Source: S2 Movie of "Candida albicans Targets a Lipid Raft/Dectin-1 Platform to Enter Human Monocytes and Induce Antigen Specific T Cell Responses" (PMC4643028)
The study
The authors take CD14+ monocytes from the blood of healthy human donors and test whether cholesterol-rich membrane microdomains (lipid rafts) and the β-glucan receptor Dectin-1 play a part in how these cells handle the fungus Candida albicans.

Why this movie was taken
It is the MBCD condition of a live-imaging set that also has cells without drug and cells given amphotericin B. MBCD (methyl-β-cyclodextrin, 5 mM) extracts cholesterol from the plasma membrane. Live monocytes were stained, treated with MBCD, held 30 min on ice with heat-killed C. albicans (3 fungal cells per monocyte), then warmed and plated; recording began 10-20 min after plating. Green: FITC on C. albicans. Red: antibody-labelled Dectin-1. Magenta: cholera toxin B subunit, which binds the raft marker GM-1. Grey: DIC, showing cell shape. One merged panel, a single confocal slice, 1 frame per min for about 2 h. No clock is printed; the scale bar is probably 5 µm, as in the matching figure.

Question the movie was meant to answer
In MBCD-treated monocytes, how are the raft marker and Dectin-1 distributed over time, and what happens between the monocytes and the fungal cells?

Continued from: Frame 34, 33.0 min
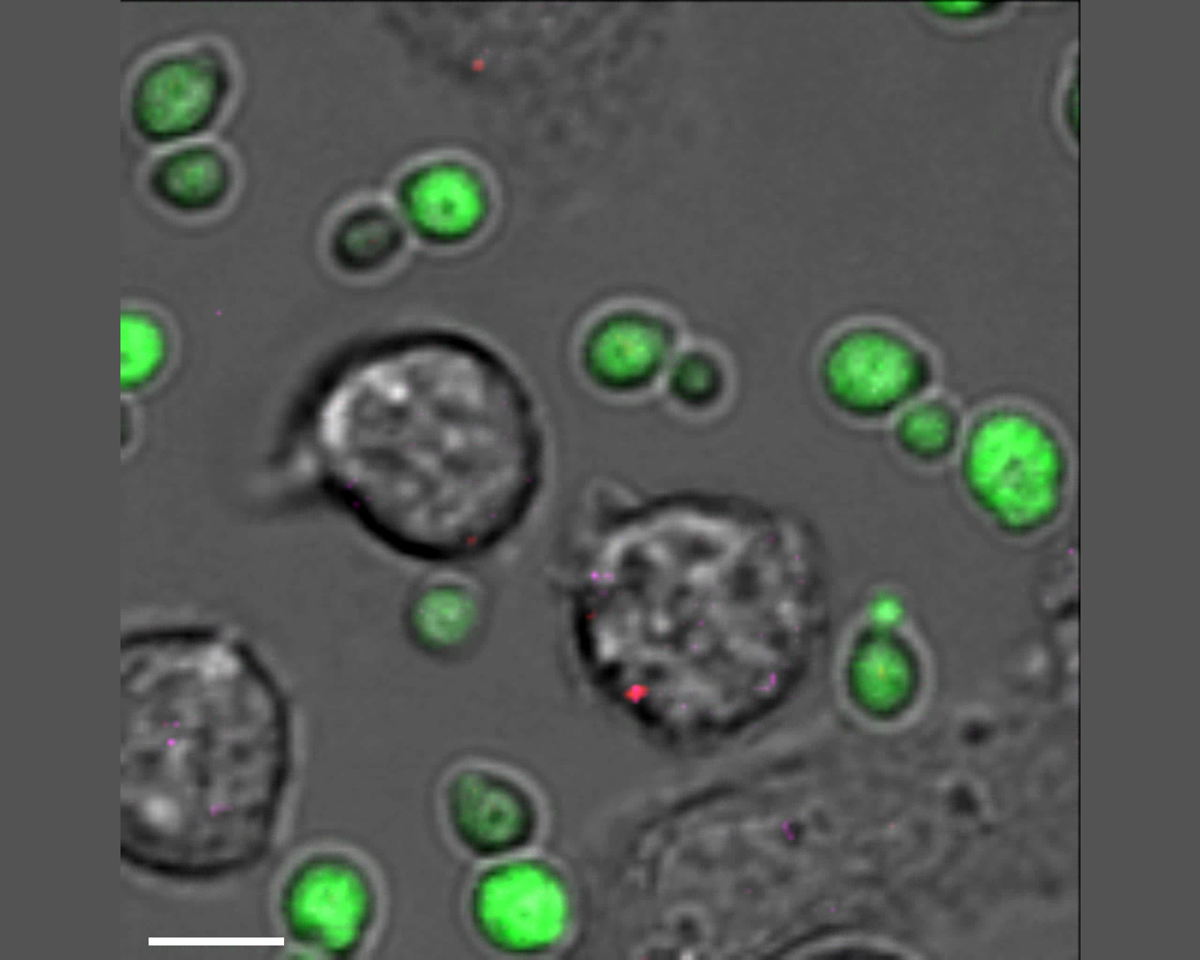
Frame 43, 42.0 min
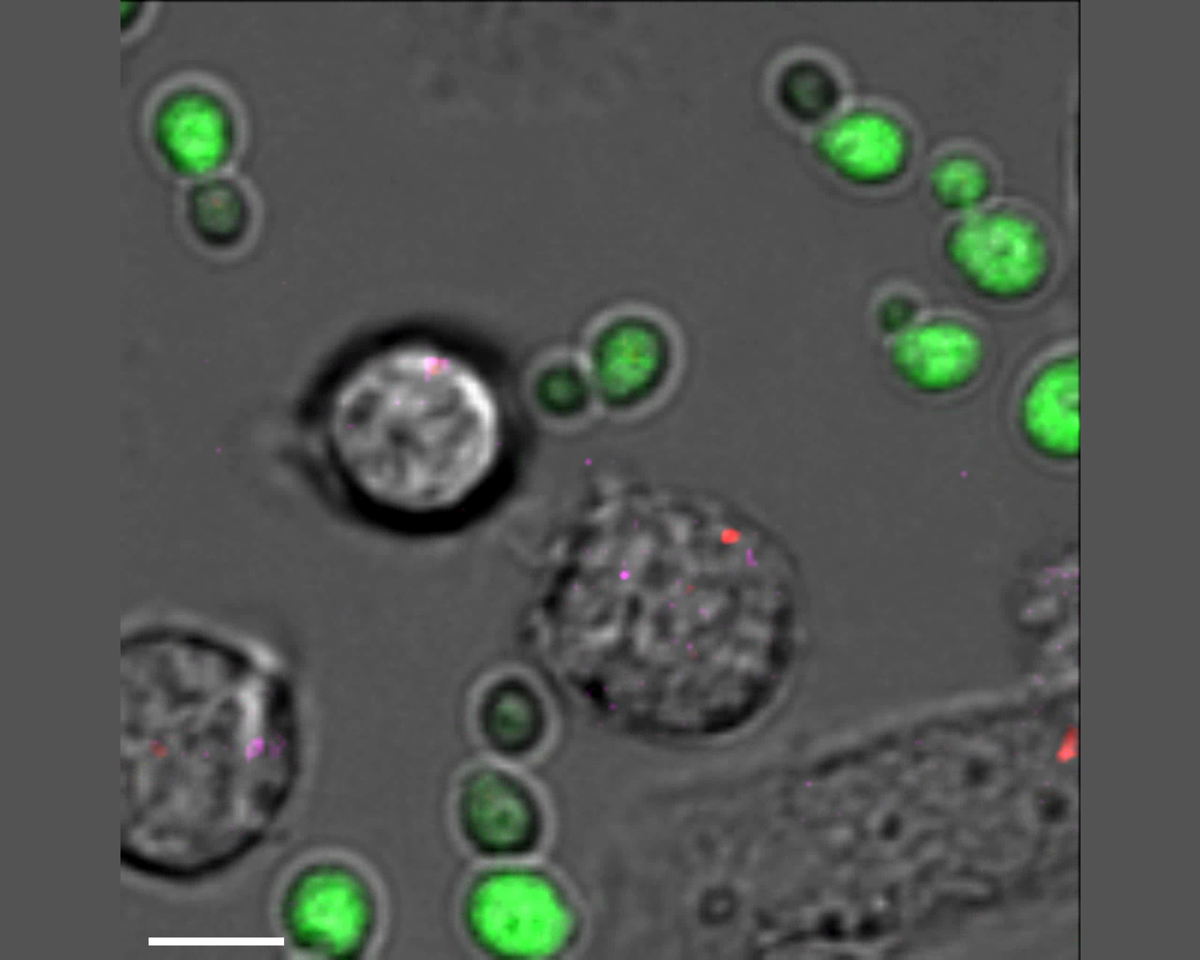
The monocytes are still reaching for yeast and for one another, but no contact becomes uptake. At 35 min the round monocyte sends a short process up to the bud of a passing yeast pair while its opposite end meets a point of the lumpy monocyte; both contacts are gone by 36 min. The lumpy monocyte comes closest to capture: at 39 min it extends a pointed process beneath a small yeast touching its margin, with Dectin-1 near the base. By 40 min the process has withdrawn and the yeast lies about 4 µm away. Dectin-1 with a little GM-1 remains at that edge, without the yeast, so local receptor clustering is not enough to hold the particle.

The central budded yeast turns its bud toward the round monocyte by 36 min and stays beside it. A ruffle meets the bud at 39-40 min, yet no cup forms. Dectin-1 on the facing margin at 34-38 min precedes contact and does not visibly accumulate there afterwards. By 42 min a small gap has opened and the monocyte looks rounder with a thick rim, perhaps from contraction, though focus could contribute. The bud's prolonged proximity allows for a weak tether, so adhesion may be weakened rather than absent.

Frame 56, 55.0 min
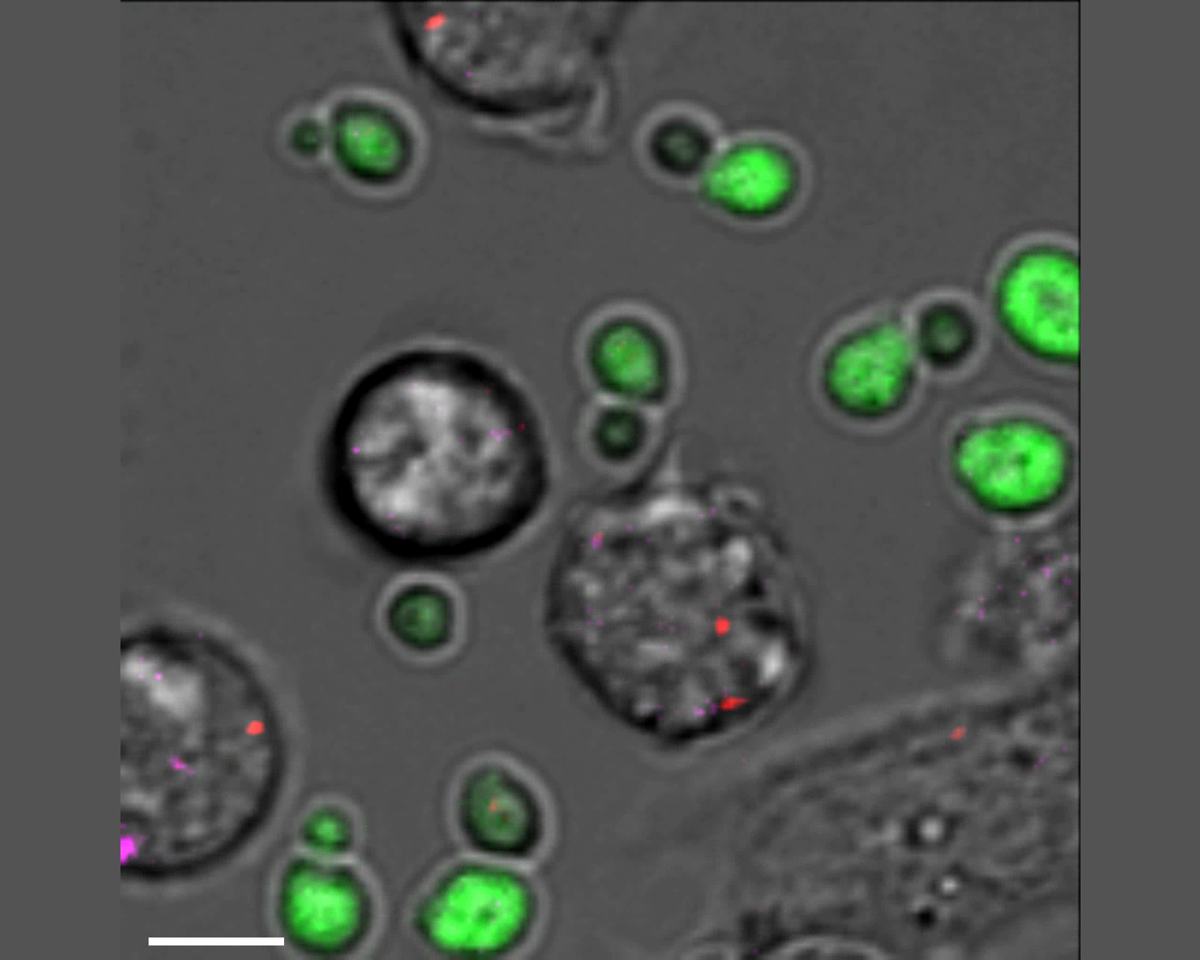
The monocytes still reshape quickly without capturing yeast. By 44 min the round monocyte points a process at the budded yeast, and by 46 min its margin meets the bud. It then directs its tapered end toward the small yeast below (48-51 min) and is smooth and round again at 55 min, with that yeast loose beneath it. This fits repeated actomyosin protrusion and retraction.

The mother yeast barely moves throughout, while its bud swings up, sideways and down and other yeasts drift. The mother is therefore probably stuck to the dish, so the bud's long stay no longer suggests the monocyte tether I proposed earlier.

At 55 min the lumpy monocyte raises a thin projection beside the bud, but its brightest Dectin-1 foci lie inside the cell and at the opposite margin, the latter beside GM-1. In the left-hand monocyte the two markers are mostly separate. Neither marker visibly gathers at a yeast contact.

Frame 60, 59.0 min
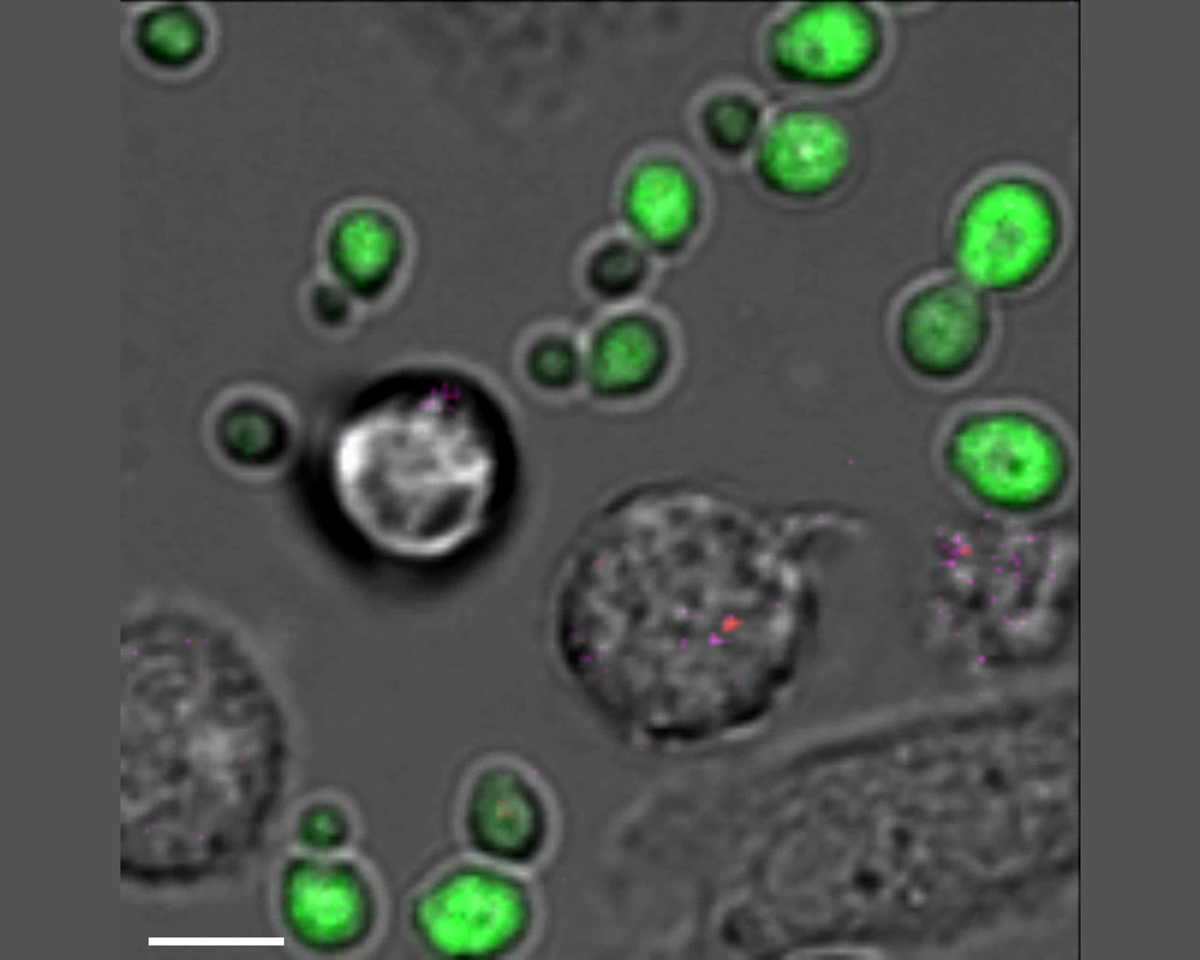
The round monocyte goes through its fastest shape changes for some time, yet still takes in no yeast. At 56 min it narrows, putting out a projection on its upper side and tapering onto the small yeast below. By 57 min it is compact and round and the yeast is loose. At 58 min it swells a blurred lobe, probably above the focal plane, which is gone a minute later. That speed fits blebbing under actomyosin contraction as well as actin-driven protrusion. GM-1 then clusters at its upper margin, with no yeast touching and no clear Dectin-1.

The lumpy monocyte exchanges its projection for a thin one of about 3 µm on another side at 59 min. Its interior Dectin-1 focus persists throughout, joined by nearby GM-1 at 58-59 min, perhaps in an endosome. The flattened cell at the far right shows Dectin-1 beside GM-1 near a yeast, but only in one frame.

The central mother yeast again stays put as its bud swings, supporting attachment to the dish.

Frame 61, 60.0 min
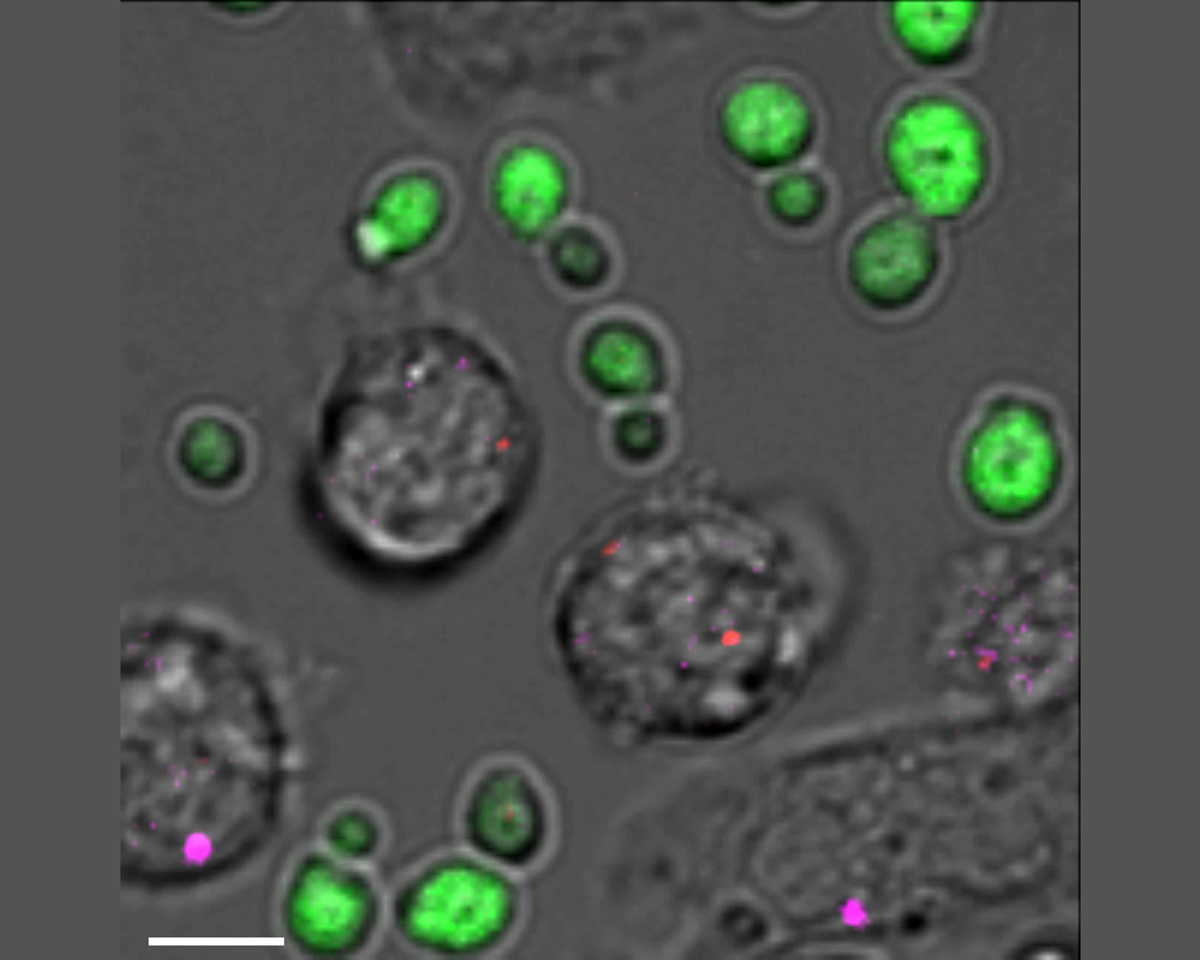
The monocytes change surface shape again, but no yeast is taken up. The round monocyte loses much of its thick dark rim and its bright centre and now looks flatter and granular, though its outline grows only slightly. It has probably relaxed or settled after rounding up, but the left-hand monocyte also sharpens, so a focus shift may contribute. The lumpy monocyte replaces its thin projection with a broad, faint veil, probably an actin-driven ruffle, which touches no yeast.

Large GM-1 spots of about 0.8-1 µm² appear at once in the left-hand and flattened monocytes, without Dectin-1 or adjoining yeast. Both cells showed spots of this size between 51 and 55 min, so these are more likely discrete structures re-entering the slice, such as endosomes or toxin aggregates, than rafts assembled within a minute. The round cell's GM-1 cluster has scattered, and its new Dectin-1 focus faces the bud across several micrometres. In the far-right cell, the Dectin-1-GM-1 pair now lies about 4 µm farther from the yeast, which weakens the case for recruitment there.

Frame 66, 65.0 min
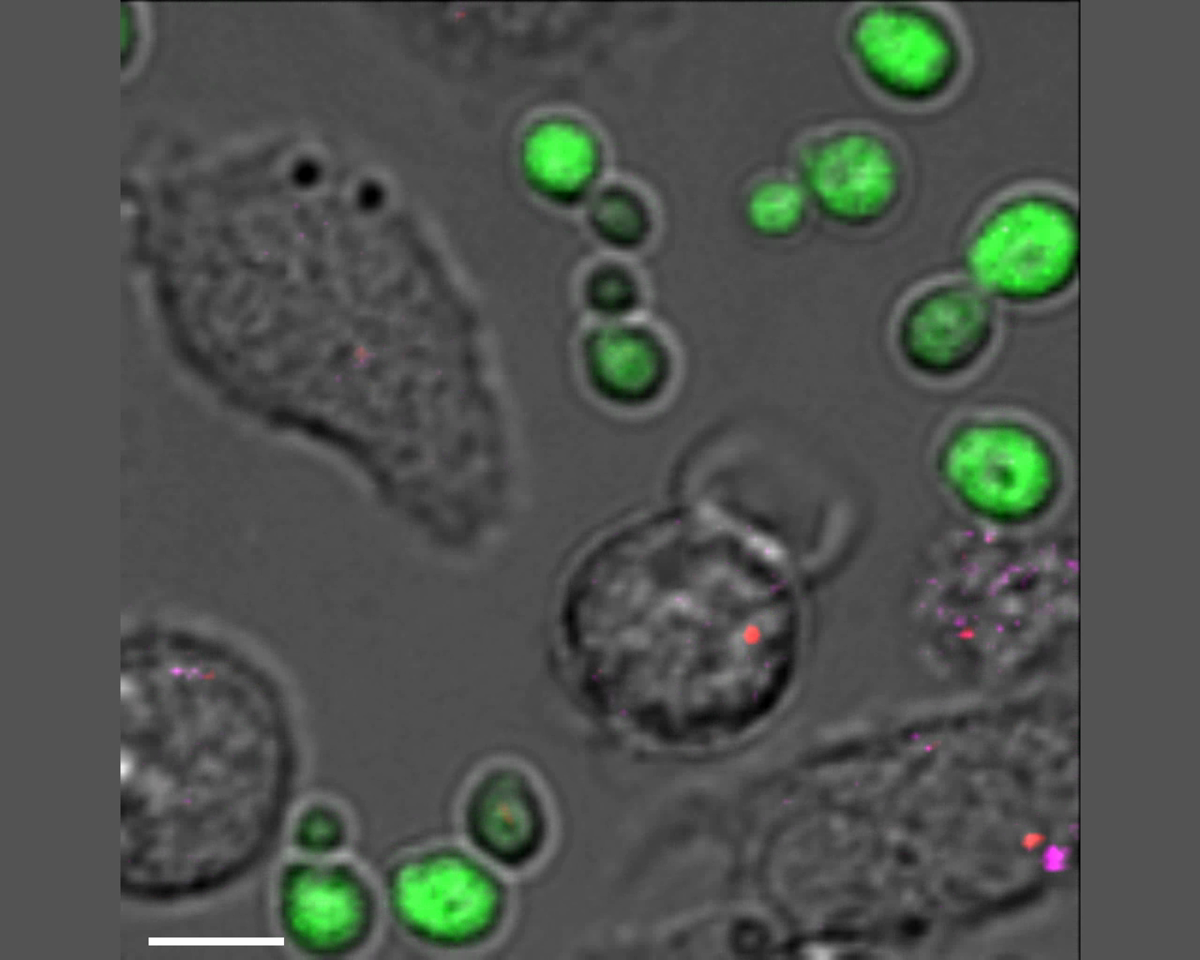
The round monocyte appears to spread abruptly, between 60 and 61 min, into a broad, thin cell that becomes longer and tapered by 62 min, roughly 17 µm long against about 8 µm before. Its flattening at 60 min may have been the start of this. Such a sudden switch suggests actin-driven spreading after firmer attachment to the dish. The centre of the cell also moves about 5 µm in the same minute, however, and two dark bodies come into view, so replacement by another cell between frames cannot be excluded; a single dark body seen in the round cell at 21-25 min favours the same cell. The spread cell carries only faint, transient Dectin-1 and GM-1. Its dark, FITC-negative bodies change position and are probably vacuoles or droplets, not swallowed yeast.

The lumpy monocyte first ruffles in place, then at 65 min throws out a clear, curved veil about 4 µm high, either a large ruffle or a bleb. It touches no yeast, and the interior Dectin-1 focus stays behind it. The flattened cell's GM-1 spot comes and goes and ends beside Dectin-1, again without yeast. MBCD-treated cells thus still remodel strongly, but none visibly captures a yeast here.

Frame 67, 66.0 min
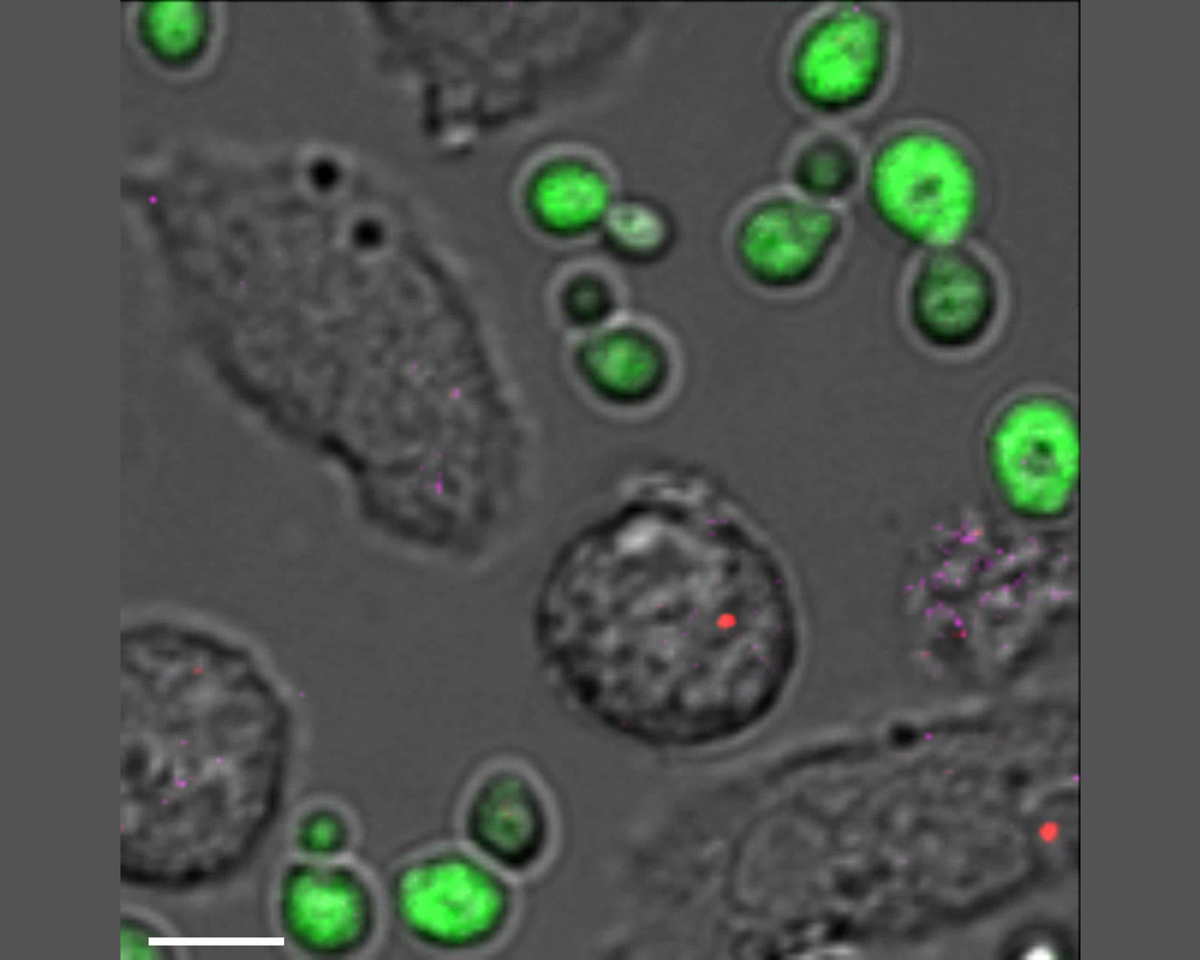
The lumpy monocyte takes back its large veil within a minute, leaving a low, crumpled fringe on the same margin as the cell body becomes rounder and slightly wider. The protrusion was smooth, domed and free of granules, with a bright line across its base. Together with this quick collapse, that favours a bleb: membrane probably lifted off the cortex, then was pulled back as actomyosin reassembled beneath it. A ruffle folding back is still possible. Cholesterol loss could weaken membrane-cortex attachment, but this movie alone cannot show that. No yeast was enclosed, and the interior Dectin-1 focus shifts only about 1 µm, so the receptor was not drawn into the protrusion.

In the flattened monocyte, Dectin-1 persists while the large GM-1 spot beside it disappears, so the two were probably separate structures rather than one raft cluster. The newly spread cell stays long and thin, supporting lasting adhesion, and the upper monocyte shows a jagged process that reaches no yeast.

